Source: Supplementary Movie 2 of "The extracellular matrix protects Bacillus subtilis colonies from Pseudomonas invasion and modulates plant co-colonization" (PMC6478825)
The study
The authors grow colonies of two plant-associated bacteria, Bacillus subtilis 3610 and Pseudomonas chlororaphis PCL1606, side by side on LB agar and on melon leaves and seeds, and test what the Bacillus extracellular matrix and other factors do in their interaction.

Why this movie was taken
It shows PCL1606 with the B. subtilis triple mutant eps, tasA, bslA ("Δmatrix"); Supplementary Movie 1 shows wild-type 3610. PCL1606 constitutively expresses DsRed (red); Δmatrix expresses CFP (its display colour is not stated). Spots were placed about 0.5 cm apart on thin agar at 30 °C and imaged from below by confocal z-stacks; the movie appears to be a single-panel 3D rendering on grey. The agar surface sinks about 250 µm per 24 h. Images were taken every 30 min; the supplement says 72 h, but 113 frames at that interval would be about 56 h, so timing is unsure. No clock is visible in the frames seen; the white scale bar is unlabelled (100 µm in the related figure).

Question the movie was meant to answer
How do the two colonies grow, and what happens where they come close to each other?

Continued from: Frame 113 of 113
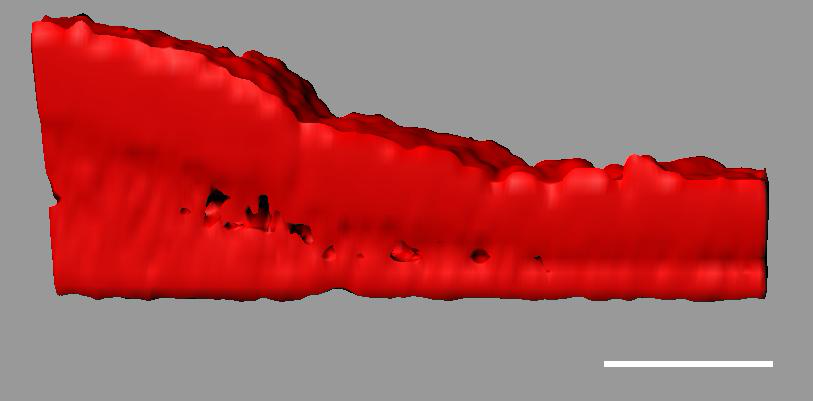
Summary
Two bacterial colonies feed, divide and spread until they compete for one stretch of agar. Times assume 30-min frames and count from the first frame, which may be hours after spotting (the wild-type movie's clock starts at 34 h); distances assume a 100 µm bar. DsRed-marked Pseudomonas is in view from about 8.5 h, and CFP-marked Δmatrix Bacillus enters opposite it at about 10 h. They touch at about 17.5–18 h, when Bacillus crosses the remaining gap within an hour. Growing chains, swimming or flow of unbound cells could do this; sliding is less likely, because in other work it needs the matrix components [PMC5374384]. Bacillus then holds, and slowly advances, the border while Pseudomonas piles up behind it.

From about 27 h, Pseudomonas appears on Bacillus far beyond that border, probably through motile settlers. These patches grow and fuse into a cover by 35 h, which joins the main colony around 43 h and keeps thickening. Bacillus shrinks to a flickering remnant at the agar, last detected at about 54.5 h. By 56 h, Pseudomonas occupies the imaged stretch. Nutrients, antimicrobials and cell death are not labelled, so why Bacillus disappears is unresolved.

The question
The movie answers this partly. It clearly shows how the colonies grow and meet: both advance, touch, and form a steep contact that shifts about 40 µm into Pseudomonas and then stays put (frames 40–71). Pseudomonas bypasses that contact, colonising the Bacillus layer from above and beyond (frames 55–84) before replacing the detectable Bacillus beneath (frames 79–113). No lasting gap forms, so neither colony visibly halts the other at a distance.

Wild-type Bacillus in Supplementary Movie 1 behaves differently. Its border gives way gradually, by some 60–70 µm at the base and more above, as Pseudomonas laps over it from the main colony. But no separate patches appear beyond, and a thick, continuous Bacillus layer remains more than 20 h after contact. At a similar time here, the layer under the satellite cover is already in islands. This fits matrix keeping settlers out, but it is one movie of each. Neither shows whether Bacillus is killed, displaced or too dim to render.

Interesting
1. Pseudomonas settles about 160 µm beyond the contact, with Bacillus between (frames 54–71). The weak point may be the wet upper surface rather than the border. I am fairly sure of the pattern, which wild type does not show, and less of the route. Flagellar and surfactant mutants, with faster, wider imaging, would test it.

2. Bacillus thins, surges and refills within half an hour to a few hours (frames 40–54), suggesting a population that flows; the wild-type layer stays smooth. I am moderately confident, because threshold flicker contributes. Tracer beads, single-cell tracking, raw intensities, and flagellar or surfactin mutants would separate flow from swimming and artefact.

3. Gaps persist within Pseudomonas, and a basal notch outlasts the CFP (frames 92–113). They might hold liquid, debris, dim cells or Bacillus spores; confidence is low, though PCL1606's type VI secretion system is known to trigger Bacillus sporulation on close contact [PMC10100999]. Because imaging is from below, the Pseudomonas cover alone should not hide Bacillus at the agar, though basal DsRed could. Membrane and viability stains, a sporulation reporter and heat-resistant colony counts would distinguish these.

